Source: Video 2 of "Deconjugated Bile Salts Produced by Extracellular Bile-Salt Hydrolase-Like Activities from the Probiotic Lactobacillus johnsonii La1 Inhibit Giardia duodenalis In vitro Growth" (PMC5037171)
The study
The authors grow Giardia trophozoites, the flagellated form that replicates in the host intestine, in axenic culture. They test whether cell-free supernatant from L. johnsonii La1 cultures affects the parasites, and what part bile in the medium plays.

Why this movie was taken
It shows the treated condition, trophozoites incubated for 24 h in Keister's medium (KM), pH 6.0, with 0.6 g/L bile salts (so in the caption; the text uses 0.6 g/L bovine bile) and L. johnsonii La1 supernatant. Video S1 is the matching condition without supernatant. In the assays, trophozoites were scored by cell shape and flagellar movement. Single panel, transmitted light (relief contrast, DIC-like), no fluorescent marker. Strain (WB or HP1), frame interval, playback speed and scale are not stated; no clock or scale bar is visible in the frames seen.

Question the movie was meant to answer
After 24 h in this medium, what are the shape of the trophozoites and the movement of their cell bodies and flagella?

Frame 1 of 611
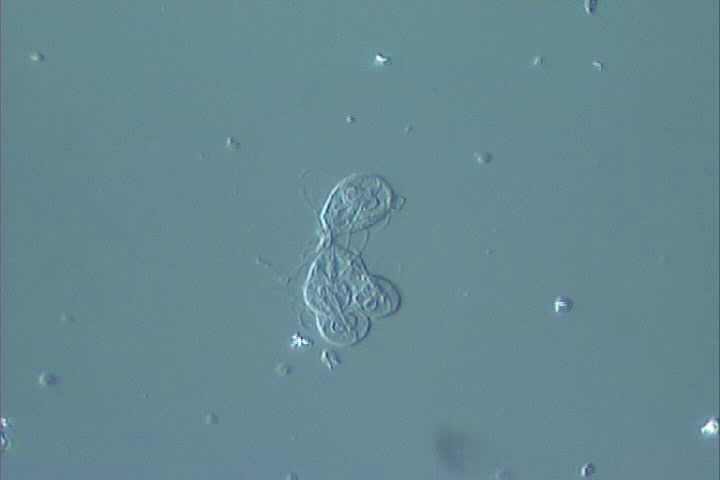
The system is a small group of Giardia trophozoites, the flattened, teardrop-shaped form that lives on the surface of the small intestine. Each trophozoite normally carries two nuclei at its broad front, a microtubule-built ventral disc thought to grip surfaces by suction, and eight flagella in four pairs. Flagellar beating drives swimming and positions the cell so that it can attach, but in motility-defective cells it was not needed to stay attached (PMC3150270). In the gut, a cell that stops beating would therefore mainly be at risk once it came loose and could not settle again. Bile is part of the parasite's normal habitat, so the experiment asks whether La1 supernatant turns this bile-containing medium hostile, perhaps because bacterial enzymes modify the bile salts.

After 24 h of treatment, about four trophozoites are clustered, with their tapered rear ends converging on a shared knot and their rounded fronts pointing outward. Their outlines are continuous, and long thin flagella reach into the medium, so they have not burst or rounded up. Their interiors are unusual, however: rounded bodies that are probably nuclei, and rod-like strands that are probably axonemes running through the cytoplasm, stand out sharply, whereas trophozoites in the matching untreated movie look smooth and full. Focus may contribute, but a thinned or leaking cytoplasm would look like this. The uppermost cell has a small round body against its margin, either a membrane bleb or something stuck to it. Clustering may come from sticky surfaces, tangled flagella or chance contact. A single frame cannot show whether the flagella move.

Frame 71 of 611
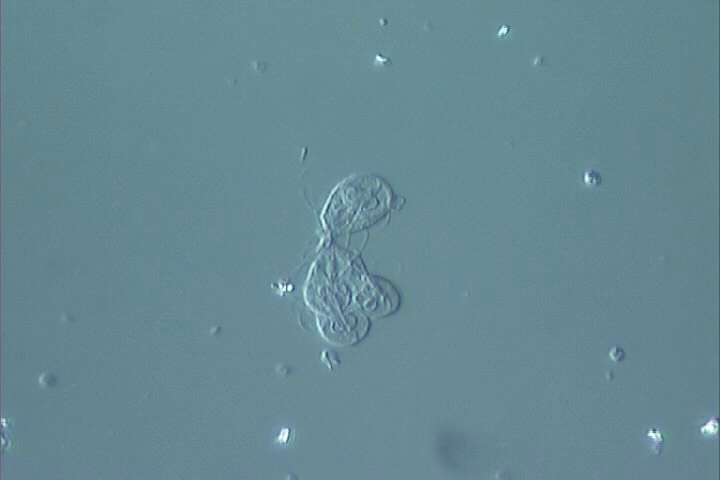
The trophozoites are not swimming, and their resolvable flagella show no beat over this interval. Every cell keeps its outline and place in the cluster, and the long flagella at the upper cell's tapered end, like those arching between it and the cells below, hold the same curves throughout. A working axoneme, powered by dynein and ATP, would be expected to put them in different positions from one sampled frame to the next, as happens in the matching untreated movie. The one exception lies inside the upper cell's tapered rear, where a small patch slowly shifts and returns between about frames 45 and 70. A loosened granule jostled by heat would explain this, although weak movement of a hidden axoneme cannot be excluded.

The medium is moving: loose particles drift past together while the cluster stays put, so the cells are held to the surface, by disc suction or by passive sticking. One crystalline particle slows and stops beside the cluster, probably snagged on flagella or in slower fluid near the surface. Shape is therefore kept while motility appears lost, which fits energy failure or axonemal arrest without the cells bursting, though these frames cannot separate those causes or show whether the cells are alive.

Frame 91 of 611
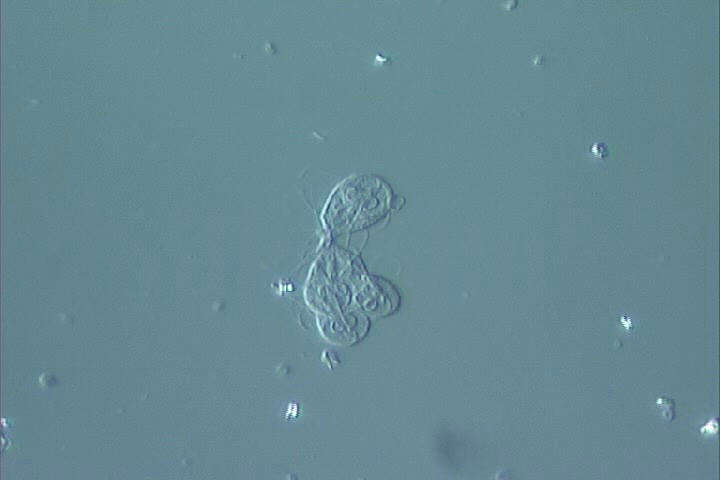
The trophozoites remain still: the cell bodies keep their outlines and positions, and the resolvable flagella hold the same curves, including those trailing from the upper cell's tapered end. The medium now offers an independent test, because a beating flagellum should stir the fluid around it. A small rod-shaped particle just beyond the upper cell's flagella turns as it drifts, veers toward the cell's front and travels more slowly than most free particles, without jerking or circling. Fluid closing in behind a fixed obstacle would bend and slow its path in this way, so nothing here requires beating, although weak movement close to the cell surface could escape notice.

The cluster's hold on the surface says little about whether the ventral discs are working. Several inert particles also stay fixed while others drift past, so the cells could likewise be stuck passively. Preserved shape with arrested flagella remains compatible with either living, paralysed cells or recently dead ones.

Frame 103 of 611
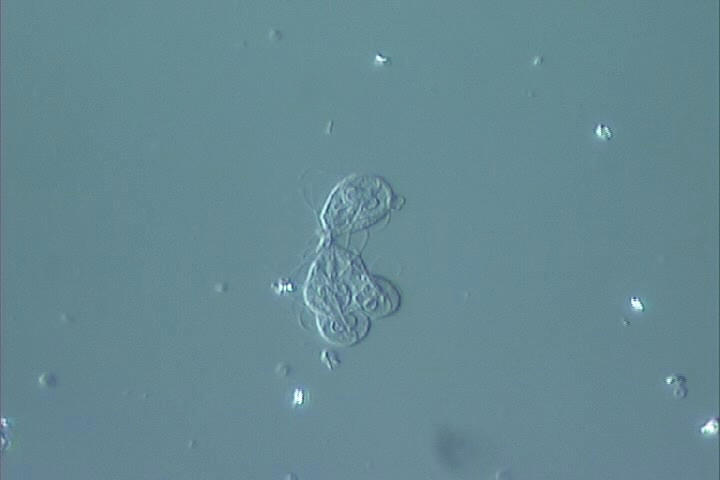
The trophozoites stay paralysed: across these frames no cell body rocks, flexes or changes outline, and the long flagella beyond the upper cell's tapered end and between the cells hold their curves, apart from faint differences at the limit of visibility. The flagella also do not visibly sway, although loose particles keep drifting past the cluster. They may be stuck to the surface, lie in its slower fluid, or be stiff. In sperm of other species, ATP loss locks dynein onto the microtubules and freezes axonemes in bent shapes. Something similar could happen here, but nothing in this movie tests it.

The rod near the upper cell still drifts more slowly and more sideways than most free particles. Its smooth turning does not require flagellar beating, since crystals far from the cells turn too. Differences in depth or flow around the cluster could explain its path, so it is not a clean test for stirring by flagella.

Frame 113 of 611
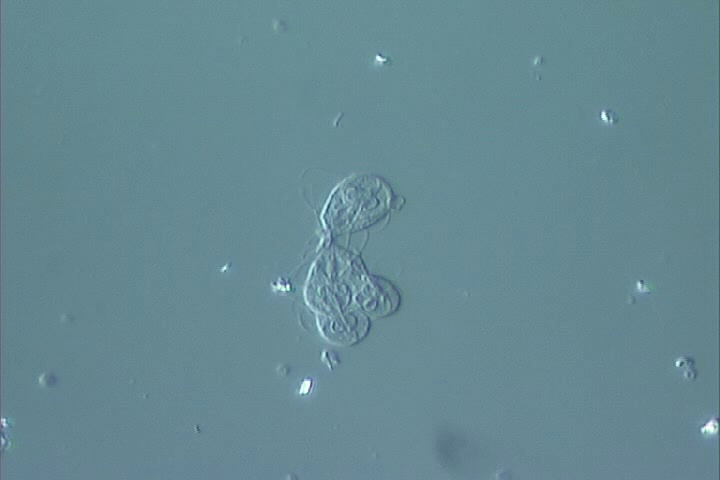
The trophozoites remain motionless: no body rocks or changes outline, and the long flagella at the upper cell's tapered end and between the cells keep their curves. Their paralysis has therefore outlasted another interval, with no sign of either recovery or breakdown.

The fluid around them also behaves as if the cluster were a passive obstacle. A crystal approaching its lower end drifts slowly and somewhat sideways, much like the rod beyond its upper end, while particles off to either side travel faster. Fluid slowed ahead of and behind an inert cluster could explain both paths without any beating, though differences in depth could do the same.

The crystal held beside the cluster shifts and turns very slightly. It is probably loosely held, perhaps on a flagellum, and nudged by the flow. Because no nearby flagellum visibly moves with it, this is weak evidence for motility. Whether these cells are alive remains open.

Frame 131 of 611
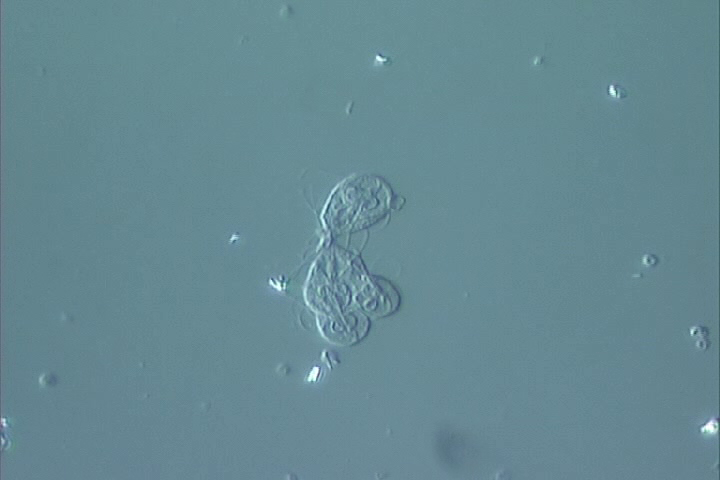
The trophozoites remain motionless, with their shape unchanged: their bodies neither rock nor change outline, and the clearer flagella between the cells and along the lower group keep their curves. The finest flagella beyond the upper cell's tapered end vary slightly in appearance, but too faintly to count as beating.

The crystal held beside the cluster turns and shifts slightly away from the cells, against the sideways part of the drift. That might suggest a tug, but the fine strands beside it, probably flagella, show no bend travelling along them. A lopsided particle pivoting on a passive tether in the flow would explain it more simply.

The crystal nearing the lower end and the rod beyond the upper end move at about half to two-thirds of the speed typical of particles to either side. This fits fluid slowed around a motionless obstacle, but free particles vary so widely that the slowest nearly match the rod. Depth could therefore explain it too, and it does not show whether the cells are alive.

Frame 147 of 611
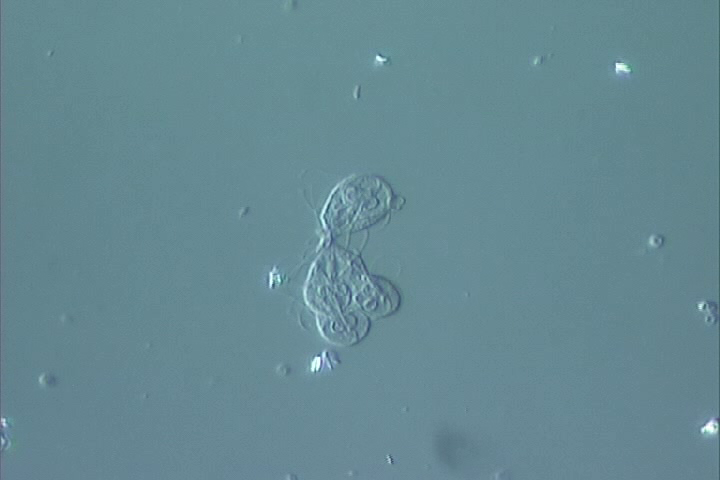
The trophozoites remain motionless and keep their outlines: no body rocks or changes shape, and the clearer flagella between the cells and at the upper cell's tapered end keep their curves. The strands crossing their interiors, probably the cytoplasmic parts of the axonemes, are equally fixed. Arrest therefore persists without visible recovery or breakdown.

The rod beyond the upper cell now travels at roughly two-thirds to three-quarters of the speed typical of particles to either side. If it is leaving fluid slowed behind the cluster, this fits a passive obstacle, although a change in depth would look similar. The crystal nearing the lowermost cell still moves at about half speed and turns as it comes close, with no sign that a flagellum bats it away or that the cell responds.

The crystal held at the cluster's side also turns and creeps slowly, partly along the drift. No visible flagellum bends with it, so a loose, passive tether remains the likelier explanation. None of this separates living, paralysed cells from recently dead ones.

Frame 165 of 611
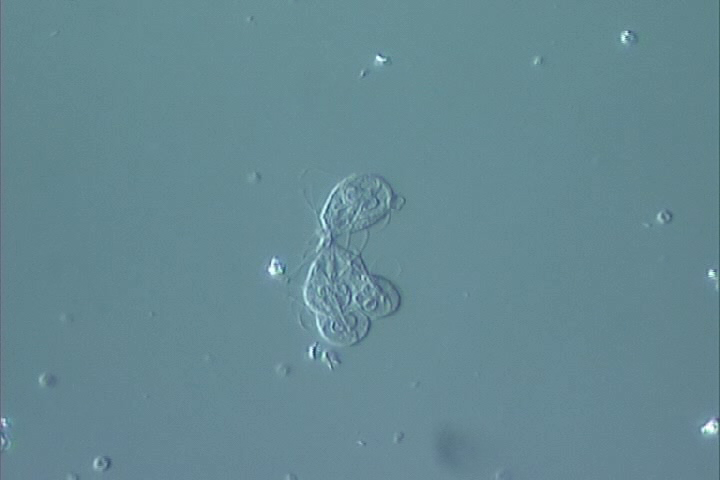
The trophozoites stay motionless even though a crystal has now come close to the rounded front of the lowermost cell. The crystal slows to roughly a quarter to a third of free-particle speed and turns beside a piece of debris that stays fixed just off the cell's front, still a short gap away from the cell margin. The debris, or slow fluid near the surface, could brake it without any help from the cell. The cell neither shifts nor changes outline, and no visible flagellum sweeps the crystal away. This fits an inert body but does not prove death, because a paralysed living cell could look the same.

The crystal at the cluster's side creeps along the drift at about a third of free-particle speed, farther than before. It is probably slipping or swinging on its attachment, since no nearby flagellum visibly bends with it. The clearer flagella at the upper cell's tapered end and between the cells keep their curves.

The rod, now well beyond the cluster, overlaps the slower free particles in speed. Because free particles vary this much among themselves, speed alone is weak evidence about stirring by flagella.

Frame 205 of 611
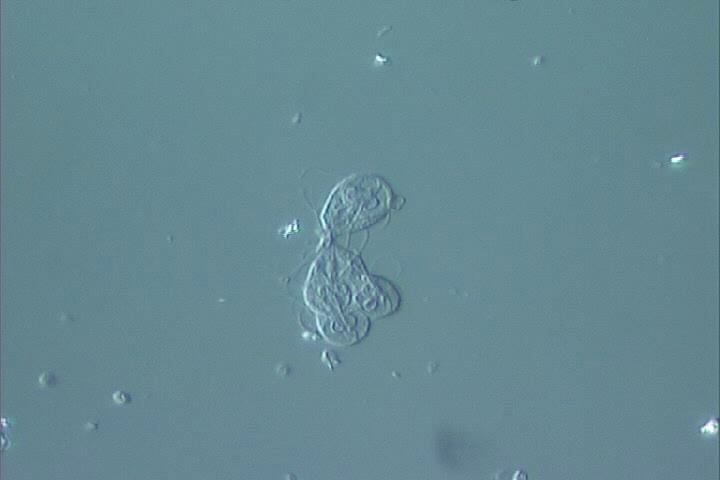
The trophozoites stay motionless, and their surroundings handle particles passively. The crystal long held at the cluster's side comes free: it creeps at first, then from about frame 185 gathers speed along the drift until it moves about as fast as a free particle nearby. The fine strands beside it, probably flagella, neither recoil nor bend visibly as it leaves, so it more likely slipped off a weak snag or left slower fluid than was thrown off by a flagellar stroke.

The crystal at the front of the lowermost cell leaves the fixed debris, reaches the cell margin and slides slowly around it toward a curved flagellum, turning as it goes, at roughly a quarter of free-particle speed. The debris stays put. The cell does not rock or change outline as the crystal passes, and the clearer flagella keep their curves. Persistent lack of response strengthens the case for arrested motility, but still cannot distinguish paralysis from recent death.

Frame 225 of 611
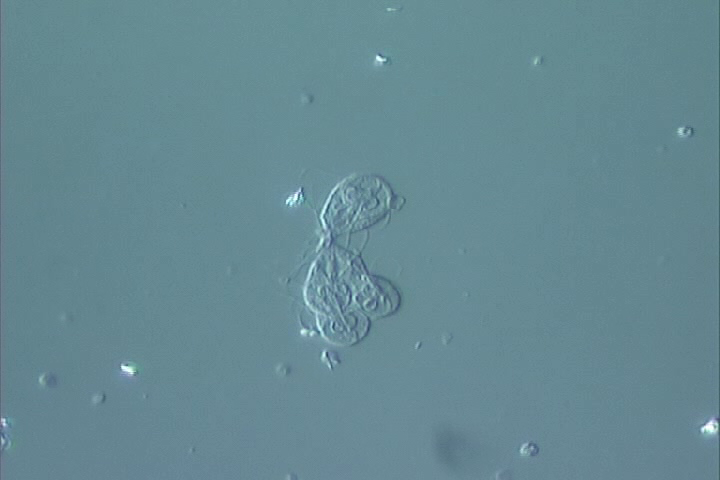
The trophozoites stay motionless, and their flagella show no sign of actively catching or repelling debris that passes close by. The crystal that came loose from the cluster's side now covers as much distance as free particles farther away, so it is probably no longer tethered. It turns as it passes beside the long flagella at the upper cell's tapered end, yet those flagella keep their curves and its path shows no jerk, so the drift alone can explain its motion. Crystal and flagella may lie at different depths, so this is not a firm contact test.

The crystal beside the lowermost cell has slowed almost to a stop near a curved flagellum, probably snagged or in slower fluid near the surface. On the cluster's other side, a small particle veers more sideways than most free ones, as expected if fluid parts around an inert obstacle. Nothing here suggests recovery of beating, and whether the cells are alive remains unresolved.

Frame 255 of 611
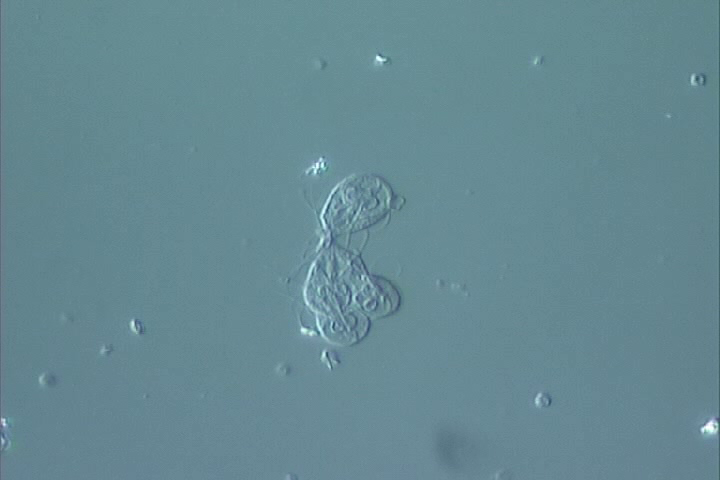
The trophozoites stay motionless: no body rocks or changes outline, and the clearer flagella between the cells and beyond the upper cell's tapered end hold their curves even after the released crystal passes them.

That crystal veers toward the upper cell's front and, late in the interval, drops to about three-quarters of its earlier speed, while most free particles keep going. Fluid closing in behind an inert obstacle would both turn it and slow it, much as seen earlier for the rod. A brief catch on a flagellar tip is also possible. No bend runs along the strands, so a stroke is not needed to explain the path.

The crystal beside the lowermost cell now stays put, turning only slightly, which favours snagging. Arrest persists without visible recovery, and whether the cells are alive remains open.

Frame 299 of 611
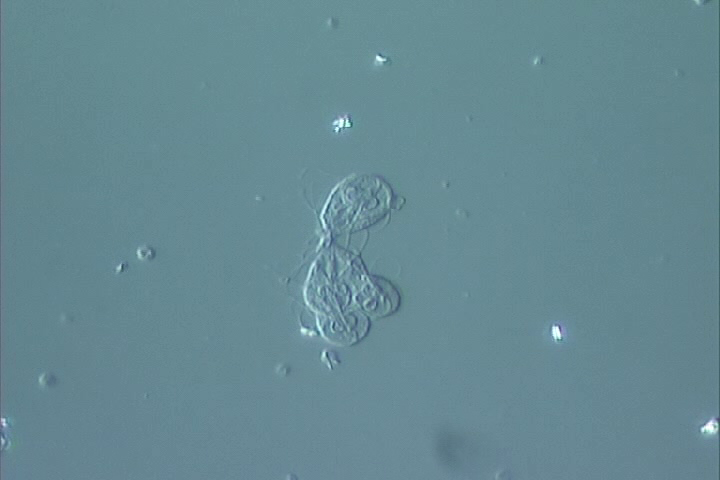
The trophozoites stay motionless: no body rocks or changes outline, and the clearer flagella between the cells and at the upper cell's tapered end keep their curves, including those the released crystal passed.

That crystal now drifts steadily away, at roughly two-thirds the speed of many free particles and with more sideways travel. Because it stays slow even beyond the visible flagella, a lasting flagellar tether becomes less likely. A fainter particle farther downstream drifts at a similarly low speed, so slower fluid behind the cluster or a different depth would explain both without beating.

Along the cluster's open flank, two small particles pass at different speeds on smooth paths, without being drawn in or flung away, so I see no sign of currents driven by the flagella. The crystal beside the lowermost cell remains snagged. Motility shows no recovery, but preserved shape still cannot tell living, paralysed cells from recently dead ones.

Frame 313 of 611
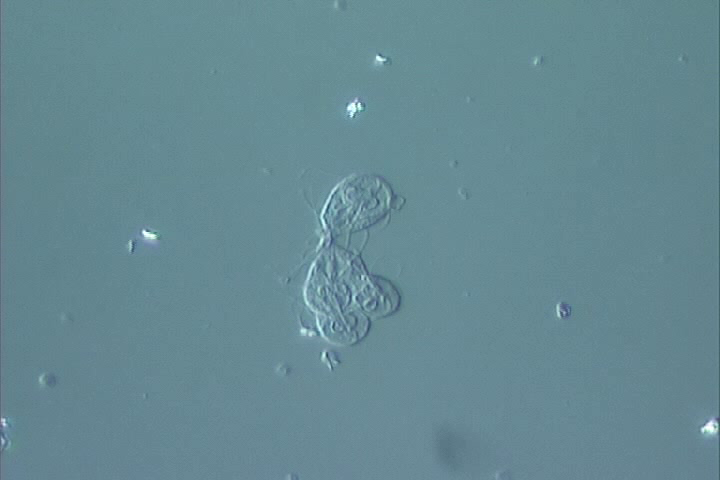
The trophozoites remain motionless: no body rocks or changes outline, and the clearer flagella between the cells and at the upper cell's tapered end keep their curves. The small round body on the upper cell's margin neither grows nor detaches, so if it is a membrane bleb, it is stable over this short interval.

Particles passing either side of the upper cell, including a fast one not far from its long flagella, keep smooth paths, so no flagella-driven current is evident. Crystals far from the cells also tumble, abruptly brightening or dimming as they turn in the optics, which again means that turning alone is not evidence of beating.

The released crystal still veers sideways, but its speed now falls within the range of free particles. That fits an untethered crystal leaving slower fluid, although a change in depth could do the same. Arrested motility persists, and whether the cells are alive remains open.

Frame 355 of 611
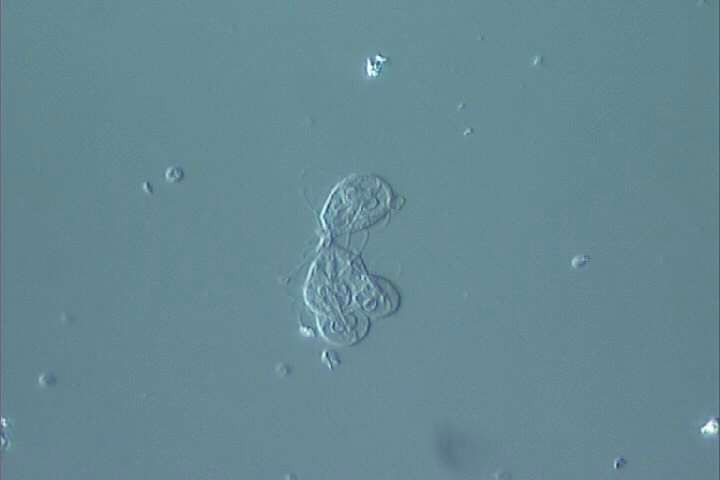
The trophozoites remain motionless. Their bodies neither rock nor change outline, the small round body on the upper cell's margin stays the same, and the clearer flagella at that cell's tapered end and between the cells keep their curves.

A small tumbling particle passes just beyond the upper cell's long flagella and drifts more sideways than most free particles, as the rod and the released crystal did. Three objects veering the same way here suggests a steady flow bending around a fixed obstacle, whereas flagellar strokes would be expected to disturb their paths. This particle keeps pace with typical free ones, however, so slow fluid behind the cluster cannot be the whole explanation for the earlier speeds; depth probably matters too.

The released crystal, still somewhat slower than most, ends beside or overlapping another crystal that stayed fixed, well away from the cells. Nothing indicates recovery, and viability remains open.

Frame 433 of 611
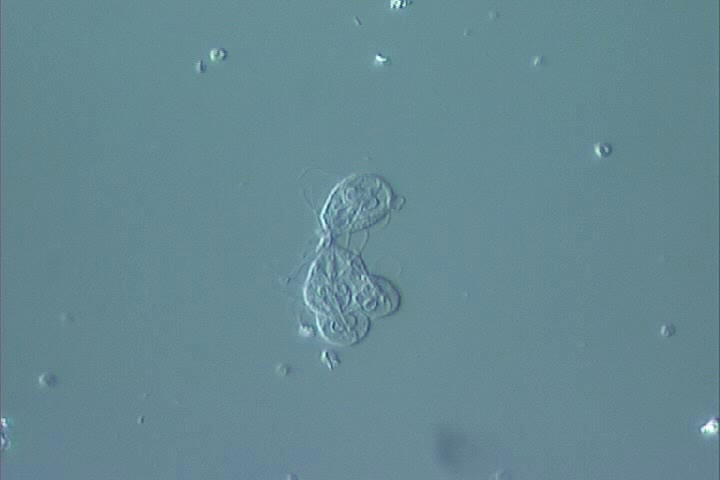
The trophozoites remain motionless. No body rocks or changes outline, the small round body on the upper cell's margin is unchanged, and the clearer flagella at that cell's tapered end and between the cells keep their curves. Arrest now spans more than half the movie without visible recovery or breakdown.

The released crystal supplies an unplanned control well away from the cells. It slows to roughly a third of free-particle speed and turns against the fixed crystal, then slips past, picks up speed and drifts off, leaving the fixed one in place. An inert obstacle can therefore slow, turn and release a particle much as the cluster did, which weakens any need to invoke flagellar strokes for the earlier catches. The nearby particles keep drifting meanwhile, so a local snag or drag explains the slowing better than a general change in flow.

The crystal beside the lowermost cell stays snagged. Whether these cells are alive is still unresolved.

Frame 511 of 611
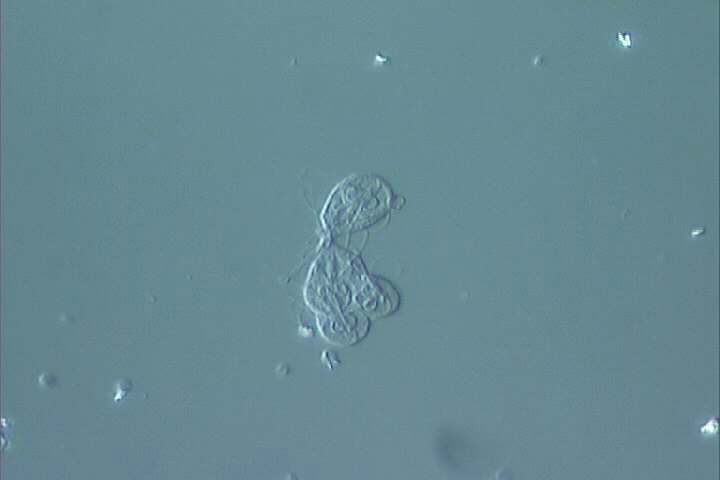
The trophozoites remain motionless. The bodies hold their outlines, the small round body on the upper cell is unchanged, and the clearer flagella keep their curves, so arrest now spans more than four-fifths of the movie.

The fluid gives no sign of beating either. Crystals well to each side drift at broadly similar speeds, while a faint particle skirting the upper cell's long flagella keeps at least that pace and veers a little more sideways on a smooth path. This repeats the deflection expected around an inert obstacle. The debris beside the lowermost cell stays held.

The abundant crystals may have a biological source. L. johnsonii La1 carries active bile salt hydrolases (PMC5810305), and the deoxycholic acid that such enzymes release precipitates in acidified culture plates (PMC5809405). Precipitated bile acids are therefore a possibility. Similar bright crystals also lie in the untreated movie, however, at about a quarter of the number per field, so at least some do not need the supernatant, and one field of each cannot establish a difference. The movie shows neither the crystals' composition nor what stopped the flagella.

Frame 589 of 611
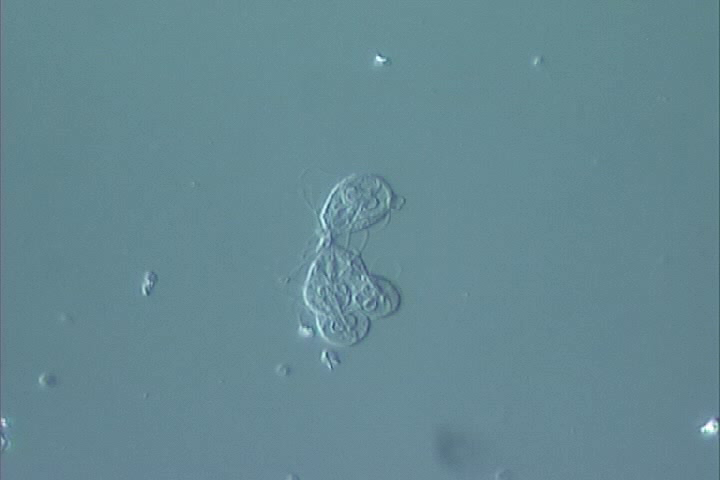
The trophozoites remain motionless near the end of the movie: no body rocks or changes outline, the upper cell's small round body is unchanged, and the clearer flagella keep their curves. The faintest tips still vary too little to count as beating. The one visible change is again inside the upper cell's tapered rear, where a small patch shifts and settles back around frame 560. Irregular, confined movement suits a loosened granule in fluid cytoplasm better than a regular beat, but its source is not resolved.

The drift slackens modestly. Particles well to either side of the cells slow early in the interval, by about a fifth, and the crystal approaching on the side of the long flagella then partly recovers its pace. Because the slowing reaches distant particles, it reflects bulk flow rather than flagellar stirring. The bodies do not shift and the flagella keep their bends, which steady drag, stiff axonemes or sticking to the surface could all explain.

These cells therefore keep their trophozoite outline but show no detectable body or flagellar movement. In the matching movie without supernatant, both trophozoites beat their flagella and one pivots on the spot, so bile medium alone did not arrest those cells. Telling paralysis from death needs a viability or regrowth test.

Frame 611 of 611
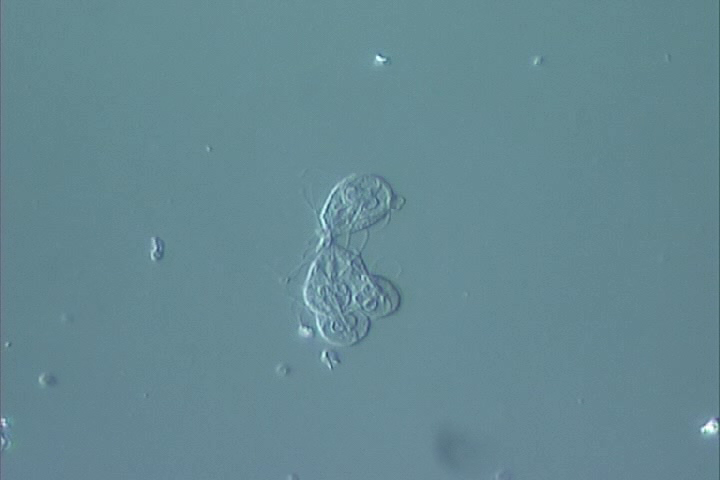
The trophozoites end the movie motionless, with no sign of bursting. Their bodies keep the same outlines and positions, the small round body on the upper cell persists, and the resolvable flagella at its tapered end and between the cells hold their curves. A crystal and a smaller particle on the side of the long flagella drift smoothly and almost in step, with no sign of stirring from the cells.

The movie therefore answers its question for this cluster: after 24 h the cells retain the trophozoite outline, with no detectable body or flagellar movement. Their nuclei and internal axonemes stand out far more sharply than in the smooth cells of the untreated movie, so an unbroken outline need not mean a sealed membrane. In other work, La1 bile salt hydrolases with bile, or deoxycholic acid, left trophozoites with protrusions and perforated membranes while the ventral disc microtubules survived (PMC5810305). Similar damage is a plausible cause here, leaving a stable cytoskeleton without the energy to beat, but neither perforation nor cell death is shown.

